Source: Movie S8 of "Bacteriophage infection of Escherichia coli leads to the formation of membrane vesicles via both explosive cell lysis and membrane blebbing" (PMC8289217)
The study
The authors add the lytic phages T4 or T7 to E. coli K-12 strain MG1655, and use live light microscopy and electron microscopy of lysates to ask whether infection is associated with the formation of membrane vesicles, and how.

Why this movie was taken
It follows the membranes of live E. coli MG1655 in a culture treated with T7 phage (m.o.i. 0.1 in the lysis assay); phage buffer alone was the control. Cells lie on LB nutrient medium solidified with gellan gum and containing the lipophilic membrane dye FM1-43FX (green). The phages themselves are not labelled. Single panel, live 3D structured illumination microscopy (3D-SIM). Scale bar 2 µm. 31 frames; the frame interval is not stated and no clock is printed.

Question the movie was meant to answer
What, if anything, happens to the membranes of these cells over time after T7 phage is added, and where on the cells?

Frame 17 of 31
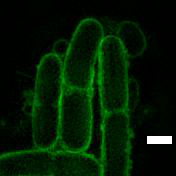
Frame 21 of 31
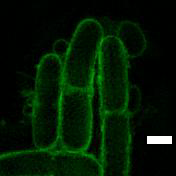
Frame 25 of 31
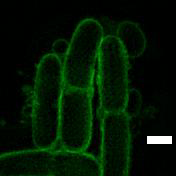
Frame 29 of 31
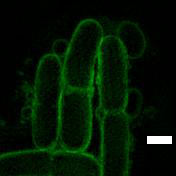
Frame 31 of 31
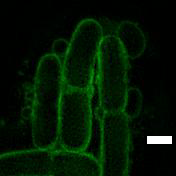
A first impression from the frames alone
A membrane patch inside the septal corner comes before a bleb outside the same corner. Seen: a compact FM1-43FX-rich patch sits at the septal corner, on the inner side of the lower compartment, in frames 15-18. It spreads in frames 19-21. From frame 22 the membrane bulges outward at the same corner, and by frames 27-28 it is a ring about a third of a cell wide with a dimmer lumen. It stays there to frame 31 while the sidewalls remain continuous and the cell does not lyse. Inference: septal membrane may first pile up or fold inside, then push out through, or lift off over, a locally weakened septal wall and reseal. This is the movie's clearest case of a vesicle forming on an intact cell. T7 endolysin could weaken the wall, but so could the cell's own septal hydrolases. The inside-to-outside order is not explained by the background.

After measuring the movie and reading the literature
Outer envelope layer balloons at a division corner
In one E. coli cell from a phage-treated culture, the outer contour at the edge of a division wall moved outward over about 20 seconds and formed a small blister, while a bright membrane spot just inside, already there before, stayed put, so the spot does not clearly come first or feed the blister.

First, what speaks against the headline. In none of three division-site events does a new inner patch come before a bleb. By eye, about 6 of 10 ringed blebs in Movies S7 and S8 lie away from division sites. No control time-lapse, z-stack or membrane-specific marker exists, and infection of this cell is not shown.

The bleb itself is real. The outer contour at the septal corner of the rightmost cell is steady through frame 19, then moves from x 101.5 to 96.9 by frame 31, while the sidewalls move no more than a pixel. At the 2 s per frame implied by Fig. 4b, that takes about 20 s. A ring simply fading in at its final place does not fit: the mixture misfit in frames 21-25 is about twice the noise, and the peak passes through intermediate positions. A vesicle rising obliquely through the focal plane is still possible.

The order is weak. A bright spot sits at the corner from frame 2 to the end at 0.95-1.13 of wall brightness. It is not displaced, barely dims, and flickers with haze elsewhere, as focus changes would cause. A small lower lobe in frames 15-18 does support the reader: it is in the top 2% of 999 overlapping membrane boxes. But it was hand-picked, also follows the focus signal, and has dropped before the contour moves.

The best reading is lift-off: the outer layer separates from a fixed inner layer, the first reader's second option. That the layer is outer membrane and the lumen periplasm is inference. The arc is brighter than other blebs (0.75 against 0.31-0.45), which counts somewhat against a single membrane. An Lpp-free groove at constriction sites offers a possible weak point, but it is far narrower than the bleb and was not measured here.

One analogue exists: in S7, with T4, a bleb grows at mid-cell over a spot and wall line that stay bright. Its start precedes the movie. The middle cell in S8 bulges at its septal corner too. S5 and S6 show no clear match.

The paper already reports blebs on intact phage-treated cells and prints this one, unmarked, in Fig. 4b; all five figures were opened. Division-plane vesicles are known in another bacterium. What is left as new is the place and layer behaviour of one event with one analogue: modest, and the cause is open.

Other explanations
1. Membrane piles up inside, then pushes out (first reader's first option): about 10%. For: the frame 15-18 lobe, top 2%. Against: spot present from frame 2, not displaced or clearly consumed; lobe down before the contour moves; focus-linked flicker.
2. A vesicle already outside the plane moving in at the corner: about 17%. For: one section, focus cycles, and the bleb on the other side of this cell changes shape abruptly (frames 10-13). Against: simple fade-in at a fixed place fails the mixture test in frames 21-25. A tilted or spherical vesicle rising through the plane could still look like a moving edge, so it is not excluded.
3. Inner plus outer membrane herniating through a wall hole: about 13%. For: bright arc. Against: inner spot stays, lumen darker than walls. No cytoplasmic marker, so not excluded.
4. Blebbing from dye, light or pad rather than phage is a question of cause, not of these shapes. Authors report no blebs in buffer; one still agrees; no control movie supplied.
T7 endolysin, host amidases, holin, spanin or lysin from neighbours cannot be told apart.

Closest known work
Nearest: PMC8289217 (source, opened), which reports the same event class and prints this bleb. Left as new: only that one outward-moving contour is at a septal corner with a fixed inner spot (1 event, with 1 T4 mid-cell analogue).
PMC7901474 (opened): Dinoroseobacter OMVs at the division plane by time-lapse; no phage, hours, layers not resolved.
PMC10865782 (opened): lambda lysis; outer-membrane blebs in EDTA-treated spanin mutants, mostly polar; holin rafts at plasmolysis-bay-like spots.
PMC9858504 (opened): Lpp-free groove at constriction sites; no blebs filmed.
PMC13423804 (opened): septal failure with blebs in PBP1b mutants under osmotic stress.
PMC5589764 (opened): endolysin wall holes and protruding cytoplasmic membrane in B. subtilis; precedent for rival 3.
PMC11222570 and PMC4475382 (opened): hypervesiculating E. coli; no septal match in passages. PMC7066135 (opened, no match for my words; abstract used). PMC8386018 (abstract only): plasmolysis and OMVs at cell tips.

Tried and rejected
Patch as a frame-15 novelty: rejected. Patch consumed: not supported; the box falls only slightly. Lateral drift: rejected. Fade-in at a fixed place: rejected for frames 21-25, less clear in 26-28. Bleaching of about 40% handled by dividing by wall brightness. Layer identity from arc brightness: inconclusive and partly adverse. The mirror corner is a poor control, rising from 0.36 to 0.5-0.6 late beside another bleb. Bleb count is by eye, two movies, no blinding. Not runnable: buffer time-lapse, z-stacks, membrane-specific markers, endolysin mutants. Searches for phage-linked septal blebbing found nothing closer.

